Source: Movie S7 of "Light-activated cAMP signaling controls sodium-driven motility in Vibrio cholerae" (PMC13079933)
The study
The authors film swimming Vibrio cholerae O1 strain AJ10, isolated from a river in Okinawa, Japan, under dim and bright visible light. They ask whether light affects motility and whether the second messenger cyclic AMP (cAMP) is involved. The bacterium swims with a polar flagellum driven by sodium ions.

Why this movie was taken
It shows the ΔcyaA mutant, in which the gene for the cell's only adenylyl cyclase (CyaA, the enzyme that makes cAMP) has been deleted. It is the counterpart of a movie of wild-type AJ10 cells given light. The paper describes its motility recordings as dark-field, so cells appear bright on a dark background; no fluorescent marker is mentioned. Single panel, labelled ΔcyaA, with a printed label reading 'Light off' at the start and 'Light on' at the end. Motility videos in the study were recorded at 60 frames per second for 10 to 20 s; the exact timing of this file is not stated. No clock or scale bar is visible in the frames seen.

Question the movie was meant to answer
How do cells without CyaA move with the light off and with it on, and is there any difference between the two?

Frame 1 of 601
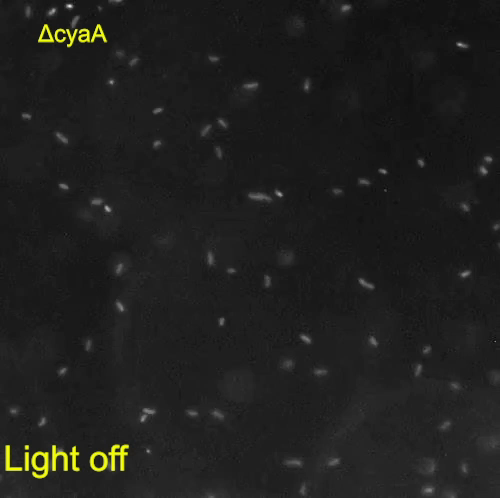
These are single *Vibrio cholerae* cells, short and sometimes gently curved rods, seen because their bodies scatter light; their flagella are too thin to make out here. In wild-type vibrios, sodium ions flow inward through the PomA/PomB stator and turn one sheathed flagellum at the pole. Rotation one way pushes the cell forward and the other way pulls it back, with a flick often reorienting it, and chemotaxis signalling through CheY sets how often the motor switches. CyaA makes cAMP, which acts with its receptor protein CRP to control many genes, in other work including ones for motility. These cells lack CyaA, so they should have almost no cAMP. The experiment asks whether they swim under dim light, and whether bright light changes that.

With the light off, several dozen cells lie scattered and mostly separate, pointing in all directions with no sign of clustering or shared alignment. A few are about twice as long as the rest, probably close to division. Many are sharp while others are diffuse discs, so the population spans several depths, with many cells near one plane, perhaps close to the glass. One frame cannot separate swimming from drifting or stuck cells; displacement in later frames will be the test.

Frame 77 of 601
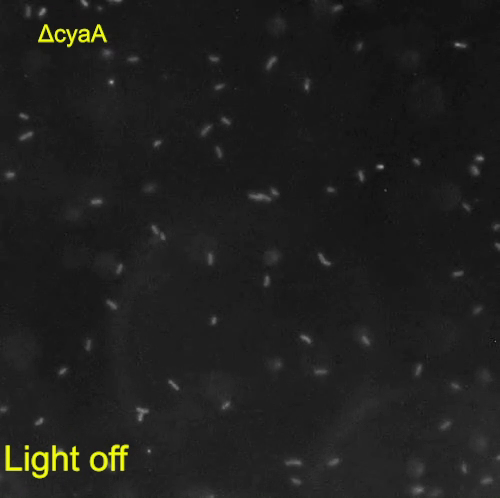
Without CyaA and with the light off, some cells still swim, so the sodium-driven motor can work when cAMP should be nearly absent. About ten cells travel at any moment: two swim past one another in opposite directions, and one small cell covers about six body lengths on a nearly straight, steady path. If playback is 60 frames per second, that is roughly five body lengths per second, slow beside the 94 µm/s average of a laboratory *V. cholerae* strain (PMC8478464), though the timing is uncertain.

The motor can also switch direction. A small cell beside a long, motionless rod backs along its own axis until about frame 25, returns over the same track until about frame 57, and backs again until about frame 72. Its body hardly turns, so its flagellum alternates between pushing and pulling, which flow or Brownian motion would not produce.

Most others are not swimming. The out-of-focus cells all shift the same way, and many sharp cells follow more slowly, which fits a weak flow that is slower near the glass. Others keep position and angle, probably stuck, while a few turn almost in place. Missing flagella, idle motors or adhesion could each account for the non-swimmers.

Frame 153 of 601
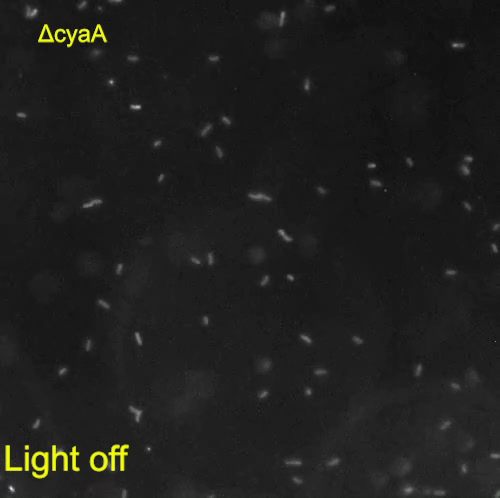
With the light still off, the same mixed population persists, and most swimmers show steady motor output rather than brief jerks. Two cells that looked like a close pair pass each other and separate by frame 102, one continuing toward an upright, stuck neighbour and the other nearly the opposite way. Each covers about three to four body lengths, still slow if playback is 60 frames per second.

One non-swimmer joins them without any light. A cell that had been turning slowly while drifting with the flow sets off at about frame 119 and swims against the drift at the usual pace. Its motor may have started, or it may have come free of the glass, so occasional starts belong to the dark baseline. The cell that was shuttling beside the long rod leaves it and blurs as it swims out of the focal plane.

A long, curved cell swims against no obvious obstacle while its outline tilts back and forth, probably because its body rolls to balance flagellar torque. I can follow no new reversal in this interval, and most immobile and drifting cells remain as they were.

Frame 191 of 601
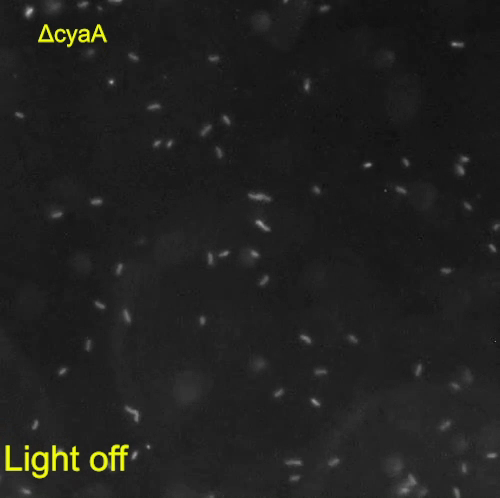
With the light still off, the swimmers keep their motors running, and close contact does not stop them. One swims up to the upright, stuck cell, overlaps it by frame 166 and emerges on the far side by frame 191, its axis tilted differently but its course little changed. The stuck cell does not move, so the two probably passed at slightly different depths, with no sign of adhesion. A small cell covers roughly four body lengths and crosses a defocused one. Another leaves a neighbour it had overlapped end to end, which looked like one long rod, so apparent length is not always a sign of division.

The long, curved cell keeps swimming, and its silhouette looks similar about every 19 frames, as expected if the body counter-rotates against the flagellum, although this sampling could miss faster rolling. I see no clear reversal. Most other cells remain stuck or drift, so the dark baseline holds.

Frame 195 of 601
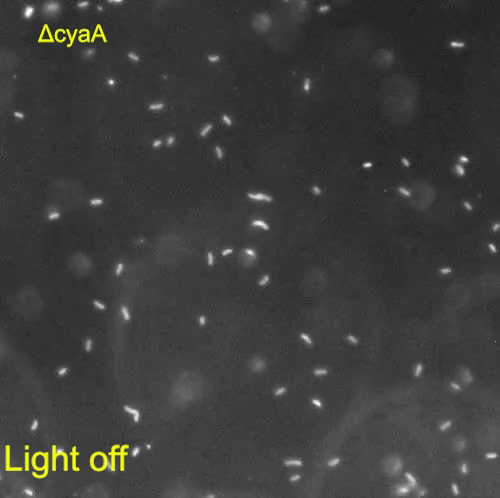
The actinic light has probably just begun to rise, and the ΔcyaA cells show no immediate motor response. Stuck, drifting and swimming cells all brighten together with the background, so this is stronger illumination scattering from them rather than a change in the cells. The printed label still reads "Light off", so it probably lags the light, and the dark baseline likely ends around here.

The swimmers hold their headings through the change. Several advance about a quarter to a third of a body length in four frames, close to their earlier pace, with no clear stop or reversal, and no stuck cell visibly starts swimming. The long, curved cell goes from a tilted to an arched outline as it moves, supporting body roll and showing that it changes well within the 19-frame spacing noted earlier. If playback is 60 frames per second, this interval lasts only about 70 ms, too short to exclude a slower response through chemotaxis signalling or any other route.

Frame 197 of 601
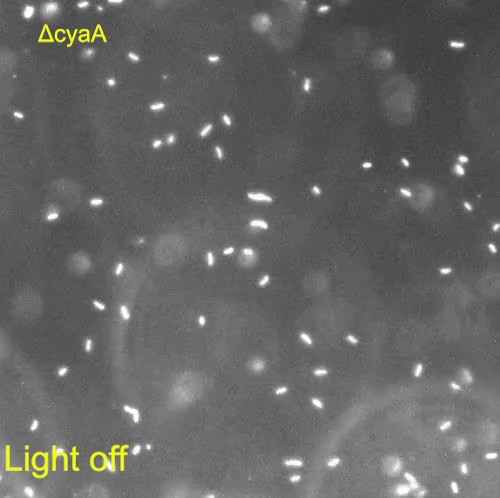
The ΔcyaA cells are now under clearly stronger light, and their motors carry on as before. Stuck, drifting and swimming cells brighten together with the background, supporting the earlier inference that the lamp came on before the printed label changed. The rods look thicker only because their scatter is near saturation, not because they have grown.

Swimmers, including the long, curved cell and the one near the defocused disc, advance about a tenth to a fifth of a body length along their previous headings, in keeping with their dark pace. None visibly stops or reverses, and no immobile cell starts moving.

At 60 frames per second this adds only about 33 ms. In *E. coli*, chemotaxis signals take roughly a tenth of a second or more to reach the motor, and changes in gene expression take far longer. This rules out only a nearly instantaneous, large effect on the motor; whether light acts without cAMP remains open.

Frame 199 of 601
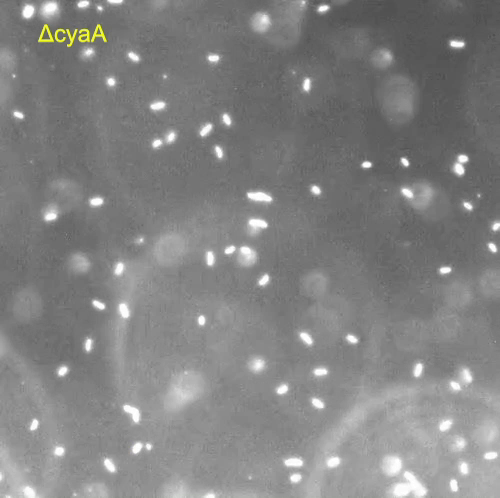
The ΔcyaA swimmers keep their motors running as the light climbs further, with no visible change in pace or heading. Two cells beside the upright, stuck cell approach each other, each advancing about a sixth of a body length. Such opposite motion cannot come from flow, so both are still swimming. The cell near the defocused disc also takes a similar small step along its earlier course. Immobile cells, including the bent pair or long bent cell, stay put, so brighter light has not visibly started their motors or freed them from the glass.

Cells and background brighten together again, and the "Light off" label has now gone, supporting a lamp switch shortly before frame 195. At 60 frames per second, exposure has lasted only about 0.07 to 0.13 s. That barely reaches the fastest chemotactic response times known in *E. coli*, so persistence here cannot yet show that light sensing needs cAMP.

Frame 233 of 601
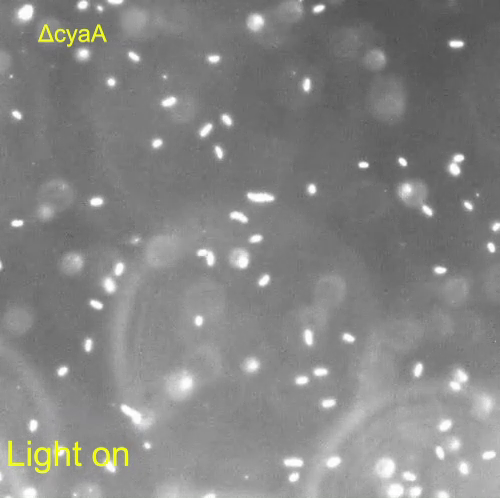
With the light on, nearly all the ΔcyaA swimmers that can be followed through the switch keep about their dark pace. The two cells that were approaching each other overlap by frame 210, then separate on their original courses, one covering about three body lengths and meeting the upright, stuck cell, the other about two. The cell near the defocused disc crosses it, and the long, curved cell keeps its heading. One swimmer goes from sharp to a diffuse disc, so it has swum out of the focal plane rather than stopped.

One swimmer does stop. It had just threaded between several blurred neighbours, and from about frame 199 it stays in place, still sharp. The timing matches the light, but so does the crowding, and the other followed swimmers did not pause, so contact or surface drag is the simpler cause.

Most stuck cells stay put. One motionless long rod seems to lengthen slightly at one end, though glare blurs its outline. At 60 frames per second, exposure is now about 0.6 s, longer than the first chemotactic responses of *E. coli*. A large, population-wide change in motor output therefore looks unlikely, which would fit a need for cAMP, but this needs the wild-type comparison.

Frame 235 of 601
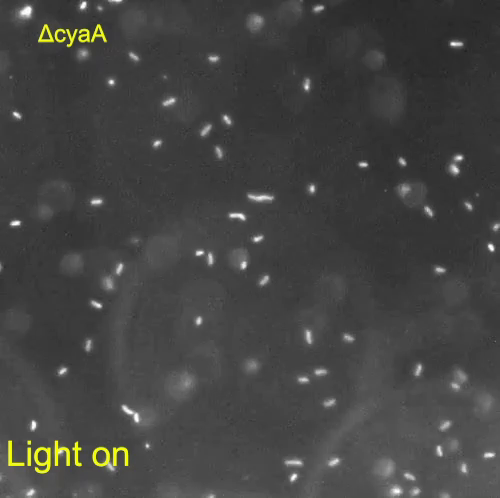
The ΔcyaA cells keep swimming as before, while the whole scene suddenly darkens. Stuck, drifting and swimming cells dim together with the background, which halves in one step and remains about twice as bright as in the dark, so this is not a cell response. A camera adjustment to the bright light is the likelier cause, because the paper's wild-type movie also dims in steps after its light comes on. A weaker lamp cannot be excluded, so the light dose from here is uncertain, but the light has not gone off.

The long, curved cell, the one just past the upright, stuck cell and the one leaving the defocused discs each advance about a tenth to a fifth of a body length, close to their earlier pace. None of them visibly stops or reverses, and no stuck cell starts moving. With less glare the rods look thin again, supporting saturation rather than growth, and the bent object now looks like two touching cells rather than one long cell. At 60 frames per second this adds only about 33 ms, so it barely extends the test of a light response.

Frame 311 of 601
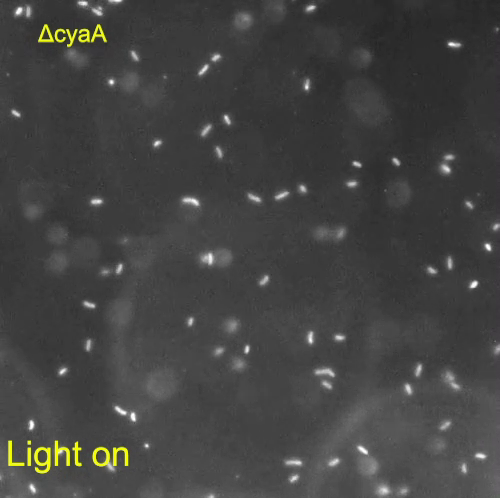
Without CyaA, most swimmers keep their motors running under the "Light on" label at about their dark pace. The long, curved cell advances about three body lengths, still rocking. The small cell leaving a defocused neighbour covers about six body lengths, but it hesitates near frame 255 and slips back slightly until about frame 263 before going on, perhaps a very short reversal. The swimmer that had halted among blurred neighbours sets off again at about frame 255 and soon reaches full pace, so its motor had not failed.

One formerly motionless cell is now moving. The long rod that was fixed throughout the dark parts end from end into two cells by about frame 255; one creeps away slowly while its partner stays fixed. This follows the light by less than a second, but one cell also started swimming in the dark, so a single start cannot be credited to light. The bent pair has also separated, and both of its cells shift slightly.

Another swimmer reaches a stationary cell and overlaps it, then makes little progress, perhaps held by contact. At 60 frames per second, light has been on for about 1.9 s, at uncertain strength. That argues against a large chemotaxis-speed response, but slower or subtle effects remain possible.

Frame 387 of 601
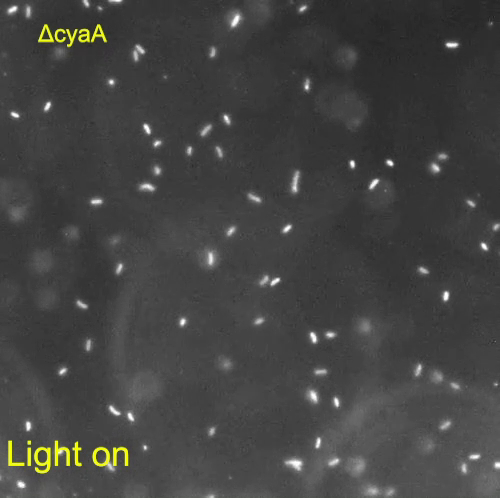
With the label still reading "Light on", the ΔcyaA swimmers keep their motors running at about the earlier pace. Two cross in opposite directions, covering roughly five and seven body lengths, so flow cannot explain their travel. A small cell advances about eight body lengths in even steps, and the long, curved cell moves two to three of its own lengths. I see no clear reversal in this interval.

The swimmer stalled against a stationary cell slides around its end and leaves toward another heading, so the hold was temporary, probably contact or surface drag rather than loss of motor power. Three blurred cells sharpen as they swim into the focal plane, so their appearance is not light-started motility.

The cell that crept away from the long pair meets a small stationary cell by about frame 343 and swings around it, first forming a V and then standing end to end with it. It moves more slowly than the free swimmers, so a weak motor or drag on the glass may hold it back. Many others stay put or drift. At 60 frames per second, about 3.2 s of exposure, at uncertain strength, produces no obvious population-wide response; subtle changes remain possible.

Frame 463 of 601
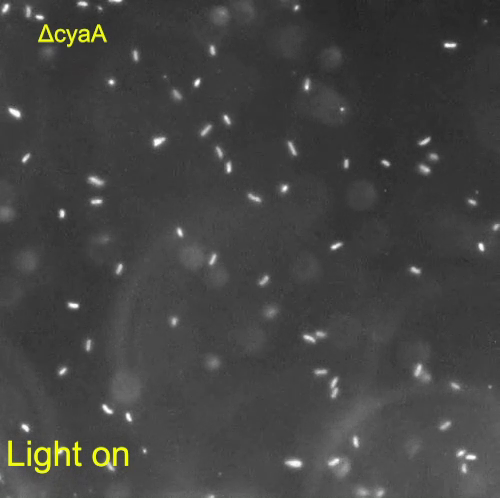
With the light still labelled on, most ΔcyaA swimmers keep up their steady motor output. Three small cells each cover about six or seven body lengths in nearly equal steps, two along gently bending paths, probably from drag near the glass or rotational diffusion. The long, curved cell moves about three of its own lengths, still rocking.

One free swimmer switches direction twice. It advances until about frame 417, backs over the same track for more than a body length until about frame 441, then goes forward again, its axis hardly changing and no sharp cell touching it. Its motor therefore still reverses, as one did in the dark, so switching needs neither CyaA nor the light.

Contact again has mixed outcomes. One swimmer runs into a neighbour by frame 400, and the two stay together as a compact wedge through frame 463; the stop follows the collision, so light need not explain it. Another swimmer crosses a cell and continues. The slow cell that stood end to end with a small neighbour leaves it and moves off, while the neighbour stays.

At 60 frames per second, about 4.5 s of light at uncertain strength brings no population-wide change, though the wild-type comparison is still needed.

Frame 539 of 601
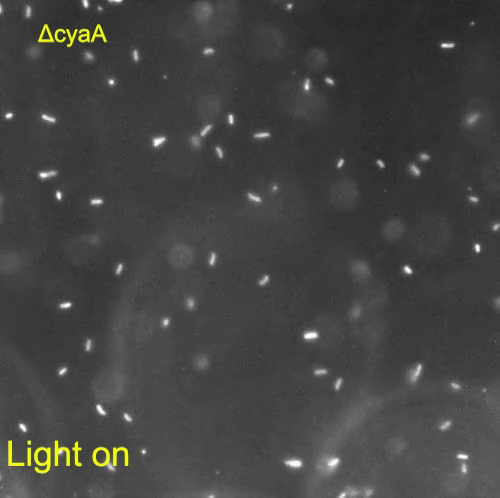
Still labelled "Light on", the ΔcyaA swimmers keep their motors running, but several now leave the focal plane. One small cell covers about seven body lengths in even steps and blurs only toward the end, while another goes about five and fades into a disc. A third overlaps a stationary cell, emerges beyond it and then fades. Because they keep advancing as they blur, the motors have not stopped. Others came into focus earlier, so this is probably ordinary three-dimensional swimming rather than avoidance of light.

The long, curved cell again moves about three of its lengths, rocking. The slow cell that began in the motionless pair turns gradually from upright to nearly level along a bending path. The collided pair stays wedged together. In another pair, one swimmer pulls away by about frame 475; its partner stays in place, turning a little, and then swims off at the usual pace from about frame 525. Cells can thus pause and restart, and this start comes more than five seconds after the light, if playback is 60 frames per second.

I see no clear reversal in this interval. About 5.7 s of light at uncertain strength still brings no obvious population-wide response.

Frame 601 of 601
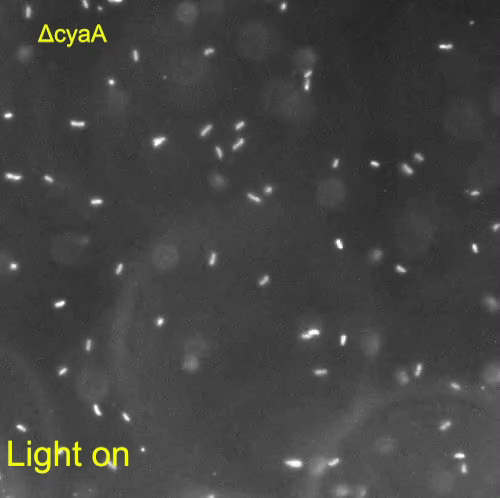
The ΔcyaA swimmers are still under way at the end, so light has not visibly stopped them. One small cell covers about four body lengths in nearly even steps, and a defocused one about five, close to the dark pace. The long, curved cell moves about two of its lengths, alternately arched and sagging as its body probably rolls. Two others sharpen as they enter the focal plane while some fade, so vertical swimming goes both ways, which argues against avoidance.

One swimmer reaches the tip of an upright, stuck cell by frame 560 and then shuttles across it, backing at about frames 566, 575 and 585 with its body lying crosswise. It makes little headway, yet its motor probably keeps switching direction while contact or an appendage holds it near the tip. The wedge holds, while one thick rod resolves into two cells.

At 60 frames per second, light has lasted about 6.8 s, with its strength uncertain after the dimming. A mixed population of swimming, drifting and stuck cells persists from dark to light, with about the same share moving, and a few cells reverse in both. That fits a cAMP-dependent light response, but the wild type must show that this light changes swimming.

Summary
*V. cholerae* swims when sodium ions flow through the motor's stator and turn a polar flagellum. CyaA makes cAMP, which acts with CRP to control many genes. These ΔcyaA cells should contain almost no cAMP, yet a minority swim throughout. Others stick to the glass, turn in place or drift with a weak flow.

Times assume 60 frames per second. In the dark (frames 1–191, about 0–3.2 s), most swimmers hold steady, straight or gently curving courses at about four to five body lengths per second. One reverses three times beside a long rod, and one cell that only drifted and turned begins to swim at frame 119. Illumination rises at frames 191–201 (3.2–3.3 s). Nearly all followed swimmers continue at their dark pace; one halts among neighbours from frame 199 to 255, then swims on. At frame 235 (3.9 s) the image dims in one step, probably a camera adjustment. Through frame 601 (10 s) the mixed population persists, with a swimmer reversing near frames 417 and 441, some cells held at contacts, and two formerly still cells moving off.

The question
Without CyaA, cells move in much the same way with light off and on. About a quarter of the sharp cells are moving in the dark and 21–29% in the light, and the typical pace changes by less than about a tenth. Frames 1–191 give the dark baseline, 195–233 the switch, and 235–601 later exposure. Starts, stops and reversals occur in both conditions, too few to compare as rates. The movie argues clearly against a large, fast effect, but the dose after frame 235 is uncertain and exposure lasted only about 6.8 s.

The other movies help only in part. Wild-type cells move several times farther per frame, with light off or on. Their moving share is about 12% before the light and just after it, and 16–19% later, so a response there is modest and gradual by this rough count. ΔcyaA cells given cAMP in the dim have nearly half their cells moving, and faster. This fits a role for cAMP in motility, but the fields and perhaps the frame rates differ, and cAMP restoring motility does not by itself show that light acts through it.

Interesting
First, the motor can reverse without CyaA. One cell in the dark and one free swimmer in the light retraced their paths without turning, and another shuttled against a stuck cell. Yet the long, curved cell swam for the whole movie without reversing, whereas forward runs in a laboratory strain average 0.62 s and backward runs 0.17 s (PMC8478464). I am confident that reversals occur, but less so that they are rare. Low cAMP might reduce switching, or slow motors might. Full-rate tracking of wild type, ΔcyaA and complemented cells would test this.

Second, the swimmers are few and slow, and added cAMP goes with more and faster swimming in the other movie. CRP-dependent motility genes may be underexpressed, leaving cells without flagella or with weak motors; CRP can bind the promoter of the flagellar gene *fliK* (PMC8753867). I am confident of the difference per frame, but not of its size in real time. Flagellar staining and tethered-cell assays, with and without cAMP, would separate these.

Third, still cells can start and swimmers can pause. One cell left a motionless pair within about a second of the light, but another cell had started in the dark and another started at frame 525. Release from the glass or from a neighbour could explain all three, and a pair that collided stayed wedged from about frame 400. Pili that bind surfaces are known to hold *V. cholerae* near glass (PMC4624765). I am confident of the starts and stops, not of their cause. Repeated light steps with pilus mutants would show whether light changes the rate.

